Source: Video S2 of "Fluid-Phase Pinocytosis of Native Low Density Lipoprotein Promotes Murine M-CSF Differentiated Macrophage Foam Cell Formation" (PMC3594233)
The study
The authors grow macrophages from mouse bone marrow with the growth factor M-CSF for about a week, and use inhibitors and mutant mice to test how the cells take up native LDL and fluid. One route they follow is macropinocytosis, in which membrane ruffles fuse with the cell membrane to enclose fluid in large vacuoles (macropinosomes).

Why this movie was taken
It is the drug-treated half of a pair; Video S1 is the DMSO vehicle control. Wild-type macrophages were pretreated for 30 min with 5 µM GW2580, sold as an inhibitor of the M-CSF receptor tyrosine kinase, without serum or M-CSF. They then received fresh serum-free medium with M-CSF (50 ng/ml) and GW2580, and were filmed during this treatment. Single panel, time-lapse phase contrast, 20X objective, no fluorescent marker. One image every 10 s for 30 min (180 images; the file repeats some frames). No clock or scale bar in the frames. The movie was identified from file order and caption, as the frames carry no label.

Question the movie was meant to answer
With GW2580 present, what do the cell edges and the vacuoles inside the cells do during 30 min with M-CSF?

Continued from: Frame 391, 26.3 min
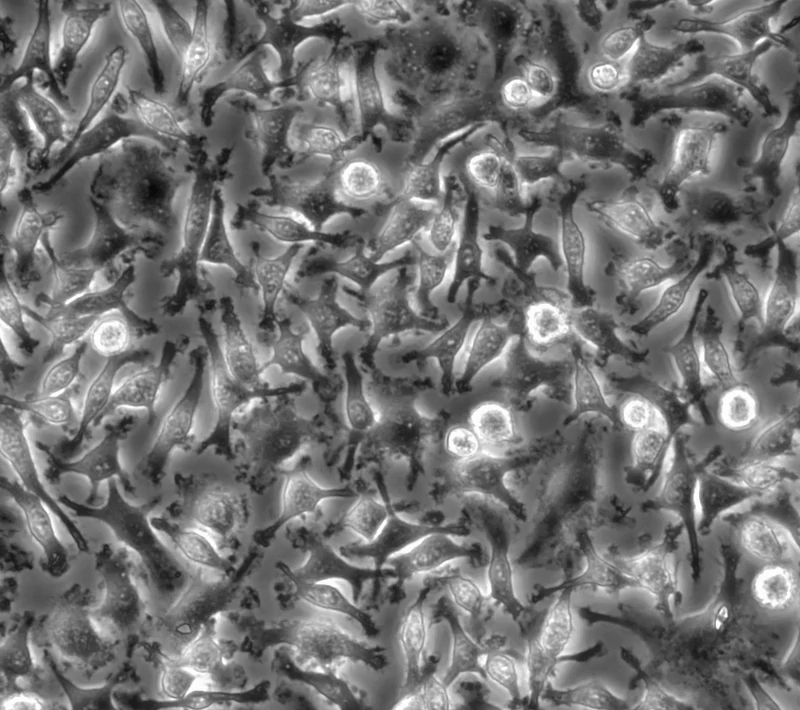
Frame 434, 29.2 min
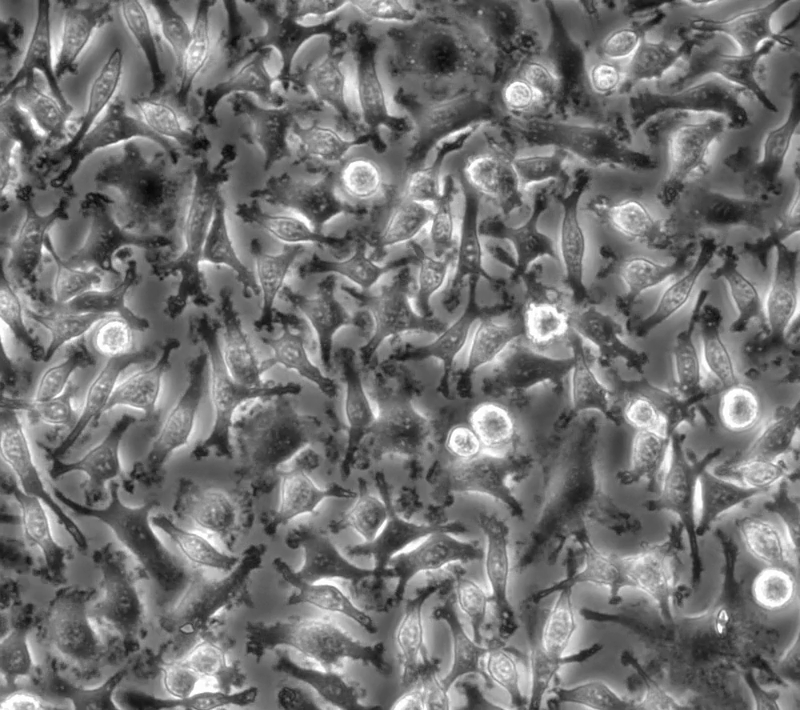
The macrophages are still ruffling as the movie nears its end, and a few of their cups now appear to have sealed. The vacuole that moved in from the margin of the broad, thin cell stays near the cell centre and slowly becomes smaller and fainter between about 26.3 and 29.2 min. Shrinking in place fits a young macropinosome losing fluid and membrane as it matures, although a shift out of focus could add to the fading. In a dark, branched cell beside the elongated one, small pale spots gather under a curled ruffle at about 28.2-28.5 min and are replaced by one round, dark-rimmed vacuole by about 28.8 min, probably a second macropinosome. The boxy, grainy cell keeps its small pale centre among the dark folds of its tip through most of this time. It has lasted several minutes, longer than the collapsing rings, but has not moved inward.

Neighbouring edges respond differently. A thin, broad cell next to the ragged, bright one draws in its margin between about 27.2 and 28.7 min, becoming darker and elongated, probably through actomyosin contraction and local loss of adhesion. A pale spindle cell shortens and brightens from about 27.2 min, while the process on one side condenses into a curled fold. The long-followed elongated cell carries dark folds at both ends.

These vacuoles are few and small, and large ones still do not accumulate in cell bodies.

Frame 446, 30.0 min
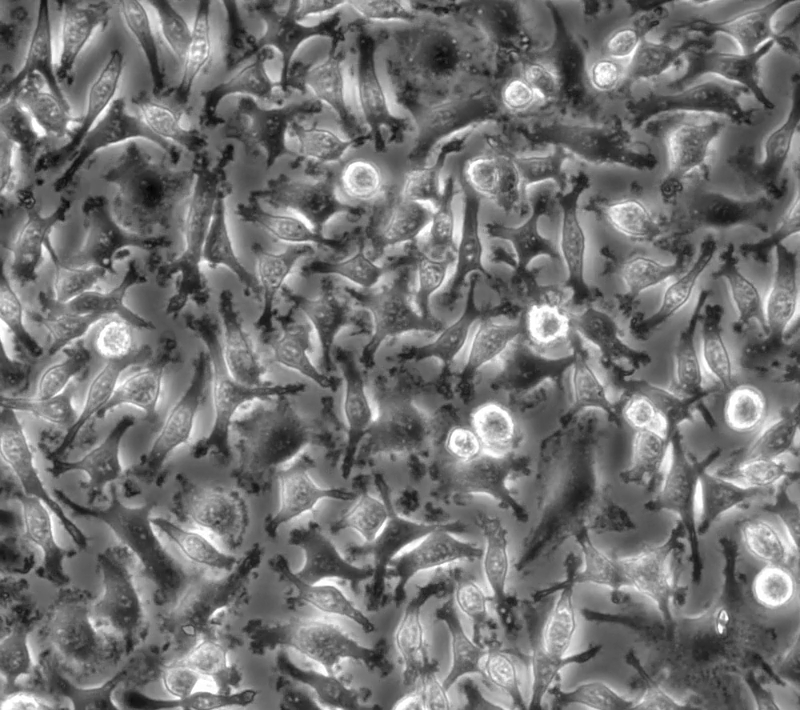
The macrophages are still ruffling when the movie ends, so 30 min of GW2580 with M-CSF has not silenced their edges. The round vacuole in the dark, branched cell persists and becomes smaller and brighter by 30.0 min, now ringed by dark cytoplasm, while the curled ruffle beside it remains a separate fold. That is better explained by a sealed macropinosome than by an open cup. The faint remnant of the vacuole in the broad, thin cell is still just visible near the cell centre.

The boxy, grainy cell rebuilds its dark tip: the solid knob at 29.2 min opens from about 29.3 min into a knot of ring-like folds with pale centres. A nearby spindle cell's tip also curls into a small loop. Both could be open cups or new macropinosomes, but filming stops before sealing or inward movement can be judged. The pale, shortened spindle cell does the reverse, losing the curled fold on one side by about 29.7-30.0 min and leaving a smoother point, probably as local actin disassembles and membrane is withdrawn.

Cell bodies still contain no obvious build-up of large vacuoles. CSF1R-independent inputs or incomplete inhibition probably sustain the ruffling, and occasional small vacuoles still seal. A fluid tracer would show how much medium they carry.

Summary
Macrophages sample fluid by assembling actin into ruffles that can curl, fuse and trap medium. Their edges did the first steps throughout: folds formed, curled and collapsed within tens of seconds, unsynchronised between cells, while most cell bodies stayed in place. The elongated cell carried folds at both ends, but the ends changed form. The one with the early rosette opened into a fan at 17-18 min, flattened into a broad sheet by about 20 min, became a crescent by 22.2 min and a narrow tip by 26.3 min, while the other lost its broad sheet near 11.2 min and kept a knobby cluster. Ring-like folds with pale centres appeared repeatedly, for example at 5.1, 11.2 and 15.2 min, and most became irregular folds, probably as open cups collapsed. Late on, a few small cups did seem to seal. Ruffling continued at 30.0 min. Residual CSF1R activity, adhesion or receptor-independent signalling could sustain it. My notes named Rac and PI3K as likely drivers; the movie identifies neither.

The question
With GW2580 and M-CSF present, cell edges kept ruffling, extending and retracting for 30 min, with no progressive shutdown: image change per 10 s fell by less than a tenth. Large vacuoles did not build up in cell bodies. The speckles that sharpen in many bodies later are mostly in nuclei, probably nucleoli, as focus or cell thickness changes. Small macropinosomes were rare but not absent: one formed at a thin cell's margin at about 24.5-25.5 min, moved inward and shrank until 30 min, and another appeared in a branched cell at about 28.8 min. The paper's DMSO movie looks different: many cells hold large, bright, round vacuoles from its first frame. Round bright bodies were about twice as numerous (roughly 250 against 110 per frame), and those that lasted at least 90 s and moved were about five times as frequent; both counts include nucleoli and halos. Image change per 10 s was about 10 grey levels with DMSO and 6 with the drug. So GW2580 probably reduces both edge activity and, more strongly, large vacuole formation, without abolishing either. The fields differ in crowding and each condition has one movie, so this comparison is only suggestive. Neither movie shows whether CSF1R was fully blocked.

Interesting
1. One end of the elongated cell stayed ruffled almost throughout while passing from rosette to fan, sheet and crescent. Adhesion or local lipid signalling may keep that site primed. Persistence is clear, the cause a guess. Actin and PIP3 reporters, with adhesion patterned or disrupted, would test it.

2. Ring-like folds often formed without a lasting vacuole, so curling and sealing may be separable steps. In other macrophages, blocking PI3K leaves ruffles but stops cup sealing, and near-complete cups fall back into the surface [PMC8355319]; weak CSF1R signalling to PI3K could do the same here. The few small vacuoles also recall human macrophages, which form small macropinosomes without M-CSF but large ones only with it [PMC4823870]. I am moderately sure of the collapses, and unsure of the link to either mechanism. Fluorescent dextran with a membrane marker, in DMSO and GW2580, would measure cups sealed per cup formed and their size.

3. One oval macrophage rounded up between about 7.3 and 9.6 min, was smooth by about 18 min and stayed round to 30.0 min, while some members of initially rounded pairs flattened (compare 0.0 and 30.0 min). These may be entry into and exit from mitosis, implying cells already committed to division finish it despite the drug. Confidence is low, since detachment or death could also cause rounding. A chromatin marker, a death dye and longer filming would distinguish them.

